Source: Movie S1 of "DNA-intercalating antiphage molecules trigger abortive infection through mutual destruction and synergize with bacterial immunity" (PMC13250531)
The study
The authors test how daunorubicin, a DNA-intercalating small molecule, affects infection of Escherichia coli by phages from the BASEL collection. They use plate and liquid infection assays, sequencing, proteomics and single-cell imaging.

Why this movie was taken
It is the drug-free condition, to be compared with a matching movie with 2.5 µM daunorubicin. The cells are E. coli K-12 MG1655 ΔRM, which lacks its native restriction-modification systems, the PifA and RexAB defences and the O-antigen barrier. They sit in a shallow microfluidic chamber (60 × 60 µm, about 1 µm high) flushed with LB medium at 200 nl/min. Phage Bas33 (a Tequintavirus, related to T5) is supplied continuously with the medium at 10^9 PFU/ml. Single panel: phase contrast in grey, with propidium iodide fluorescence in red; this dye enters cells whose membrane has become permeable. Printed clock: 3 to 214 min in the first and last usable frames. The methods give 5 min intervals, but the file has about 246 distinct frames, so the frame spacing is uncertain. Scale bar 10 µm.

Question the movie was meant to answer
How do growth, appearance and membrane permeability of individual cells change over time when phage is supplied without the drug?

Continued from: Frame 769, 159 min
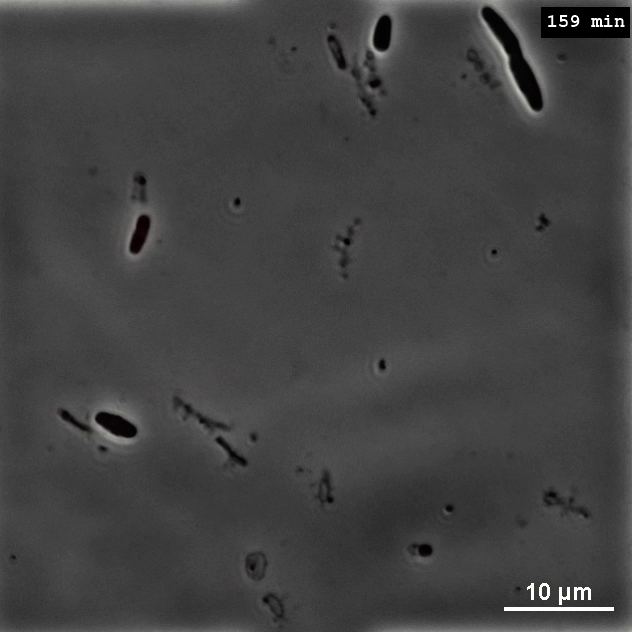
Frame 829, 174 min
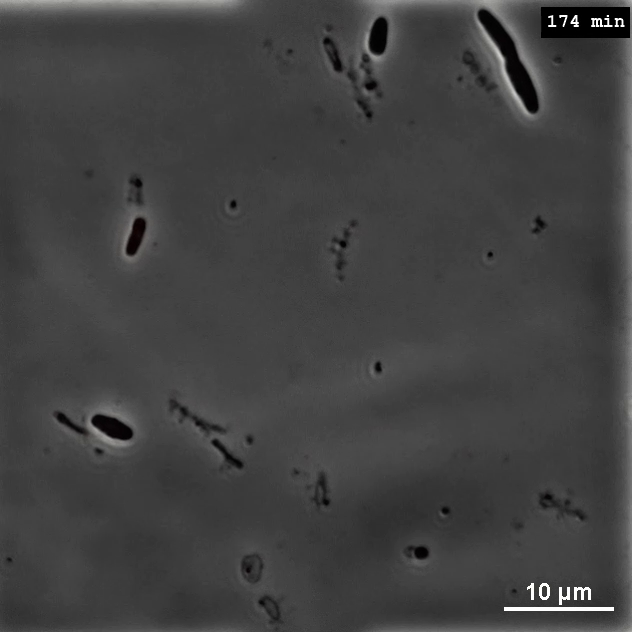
The surviving hosts remain arrested, and none bursts in these 15 min. The constricted rod keeps its length and furrow depth, and the first lysed cell's sister is almost unchanged. Any lengthening of the small upper-cluster cell is within measurement error. All three stay dense, so wall growth and division have effectively stopped without bulk loss of contents. The small cell excludes propidium iodide completely. The sister keeps only its trace of signal, and a barely measurable one begins in the constricted rod, too weak by itself to show a leak.

The last burst was by 119 min, so these cells have gone about 55 min without lysis, while T5-like phages have reported latent periods of about 50-60 min (PMC7472727, PMC9788193). Given their long exposure, this favours aborted or stalled infection, or damage that blocks growth without opening the membrane. Nutrient shortage is less likely if LB is still reaching the chamber, but the images cannot confirm that.

The bent pair's survivor fades slightly further while keeping its rod shape and density, consistent with slow loss of dye-binding nucleic acid inside an intact wall. The ghosts no longer visibly break down.

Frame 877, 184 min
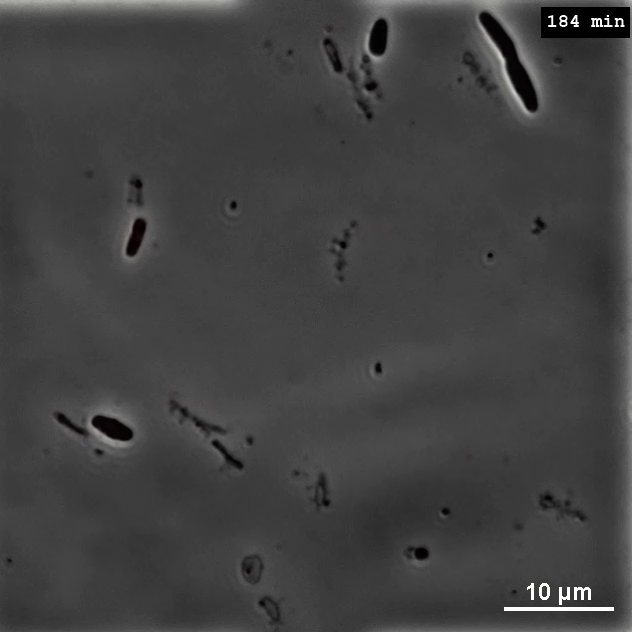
The stalled survivors are starting to lose their inner-membrane barrier rather than recovering. The first lysed cell's sister, with only a trace of propidium iodide until now, stains more clearly by 184 min while keeping its stout shape and dark contents. This repeats the early course of the bent pair's survivor: a small leak lets dye reach nucleic acid without the wall giving way. That suggests slow death of a blocked or infected cell rather than endolysin-driven bursting, although the signal is still faint.

The constricted rod shrinks again after more than 40 min at constant size, losing about 4% of its length and 9% of its outline area between 179 and 184 min. A very weak propidium iodide signal grows in it at the same time. Unlike its earlier, dye-free shrinkage, this one therefore probably goes with a leaking inner membrane.

The small upper-cluster cell stays static, dense and dye-free. No host bursts, and the bent pair's survivor keeps its shape and weak stain.

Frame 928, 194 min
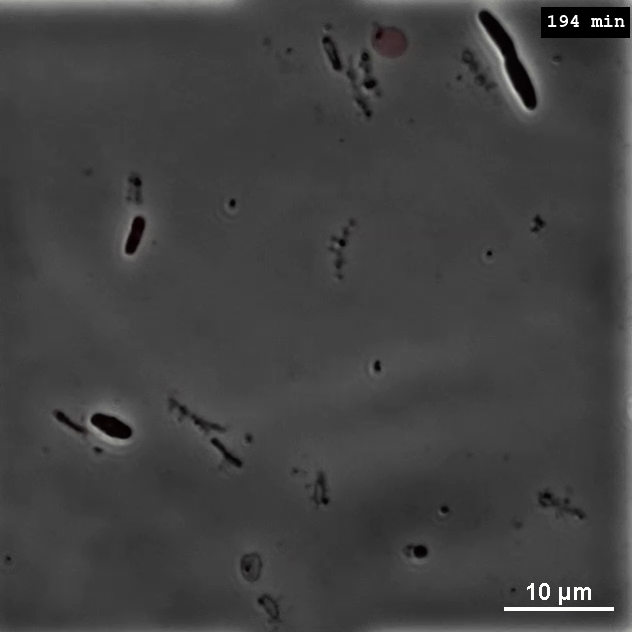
The small upper-cluster cell, dense and dye-free until 184 min, abruptly loses its wall and membrane barriers by 189 min. It swells into a pale, sharply edged round body about 3 µm across, roughly twice the cell's former outline area, evenly stained with propidium iodide and with a small dark remnant on its rim. This shape fits a cut wall that no longer holds the rod, while an outer envelope, probably outer membrane, still encloses diluted contents. Unlike most earlier ghosts, this one keeps stainable nucleic acid, and its size and stain barely change by 194 min. Its DNA was perhaps less degraded or packaged, or simply could not escape.

Very late phage lysis is plausible, so the earlier view that normal lysis was unlikely here was too strong; delayed wall failure in a damaged cell remains an alternative.

The first lysed cell's sister keeps its shape and its faint stain. The constricted rod shrinks slightly further and its weak stain continues to rise, so it too appears to be leaking slowly. The bent pair's survivor is unchanged.

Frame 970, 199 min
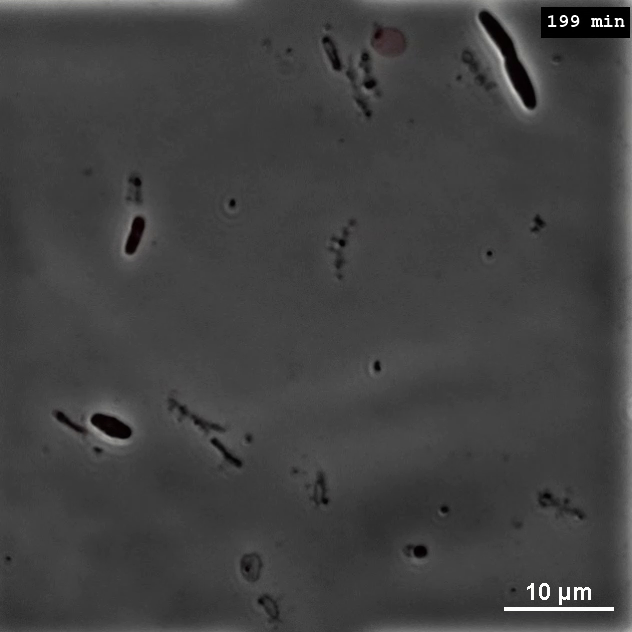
The system changes only slowly over these 5 min: no host bursts or grows measurably. The round body left by the small upper-cluster cell is beginning to deflate, losing about a tenth of its area and about a fifth of its total propidium iodide signal, but it keeps most of both at least 10 min after the wall failed. The oval cell's rounded ghost, by contrast, crumpled within 5 min of bursting. The remaining envelope, probably outer membrane, therefore seems closed enough to hold most of its large nucleic acid while letting the small dye through. The loss is probably early escape of contents, because size and stain fall together.

The constricted rod keeps its furrow and dense contents, but its propidium iodide signal rises clearly above its former zero level, so its inner membrane no longer excludes dye. The first lysed cell's sister holds its faint stain without further increase. The bent pair's survivor keeps its rod shape and weak stain. Three intact-looking rods are thus leaky to different degrees.

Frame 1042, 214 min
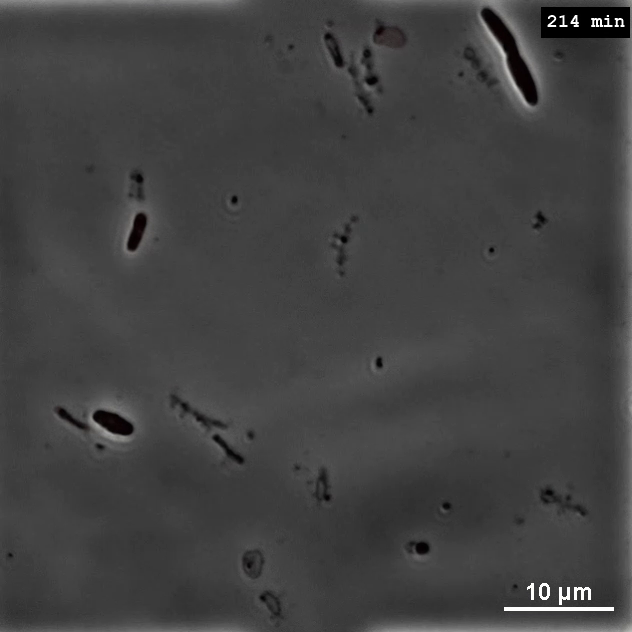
The last round ghost gives way and the last dye-excluding rod becomes permeable. The body left by the small upper-cluster cell deflates gradually to 209 min, then flattens between 209 and 214 min to about half its 199 min area, with a sharper dark remnant at its rim. It has lost roughly two thirds of its propidium iodide signal since 199 min. The envelope has probably torn or leaked, letting out fluid and nucleic acid. It therefore held much of its contents for about 20 min after wall failure, far longer than the oval cell's ghost, but was not a lasting seal.

The constricted rod keeps its furrow and dense contents, but its stain nearly doubles in these 15 min and now approaches that of the bent pair's survivor. The first lysed cell's sister also stains slightly more. Dye thus enters all three remaining rods while their walls hold, so arrest ends here in slow permeabilisation, with no measurable regrowth.

Without drug, most of the original cells have lysed, usually abruptly, from dense and dye-free to ghosts with little stain. Three rod-shaped cells remain, all permeable to some degree. Why they resist bursting cannot be read from these images.

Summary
Bas33 turns growing *E. coli* into lysing hosts. Tequintaviruses typically shut off the host early, then release progeny when holin and endolysin breach the inner membrane and wall. At 3 min about 15 cells are dense and dye-free. Several stout rods soon stall, while slender ones elongate, some dividing until about 38 min. One cell bursts by 18 min, while still growing and too early for a typical latent period begun at the clock's start, and a second leaks at 45 min. Five burst by 59 min and one more by 64 min, recently grown or divided. By then almost all elongation has ceased, consistent with host shut-off. Further bursts follow at 80–89 min (two), 94–99 min (two), 114–119 min and 184–189 min. About 14 of 17 original and newly divided cells are thus destroyed, mostly within one 5 min step. At 214 min three dense rods remain, all arrested and all leaky to propidium iodide to some degree. Phage particles and DNA are invisible here, so infection is inferred.

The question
The movie answers it clearly for these few cells. Without drug, growth is uneven at first and mostly stops by 59–79 min. Cells stay dense until they abruptly become pale ghosts, vesicles or fragments (3, 59 and 109 min). Propidium iodide is a poor count of this death: most ghosts stain little, probably because their nucleic acid has gone. Signal appears in the leaky chain rod (strongest at 49–54 min), the bent pair's survivor (a trace at 59 min, peak at 144), the late round ghost (189–214 min), the first lysed cell's sister (a trace from about 139, clearer from 184) and the constricted rod (clear by 199). In the matching movie with daunorubicin the outcome differs: most cells keep their rod shape, about a dozen cells or clusters become strongly red, and only one burst is evident by 218 min. That is one field per condition, and the drug's own fluorescence may add to the signal.

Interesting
First, the bent pair's survivor never bursts. Its stain rises until 144 min, falls by about two thirds in 15 min while the cell shrinks by nearly a fifth, then levels off. The slow leak is well supported; its cause, such as blocked infection or adsorption damage, and nuclease digestion as the reason for fading are guesses. Labelled phage DNA, a membrane-potential dye and lysis-gene mutants could separate these.

Second, the constricted rod shrinks and recovers: from 10.5 µm at 79 min to 8.9 µm at 99 min, with about a quarter less outline area, then back to 10.5 µm by 134 min, where it stays until 179. It excludes dye throughout this cycle and other dense cells do not follow. It shrinks again from 184 min, now taking up dye. The size change is well supported; turgor loss and return explain it better than regrowth, with moderate confidence. Osmotic shocks, a membrane-potential dye and a wall-synthesis label would test this.

Third, the small upper-cluster cell becomes a round body at 189 min that still holds some stain 25 min later, unlike most earlier ghosts, though it loses most of its signal as it deflates. Its host DNA may have escaped degradation. The retention is clear, but it is one cell; labelled nucleoids and phage nuclease mutants would test the explanation.

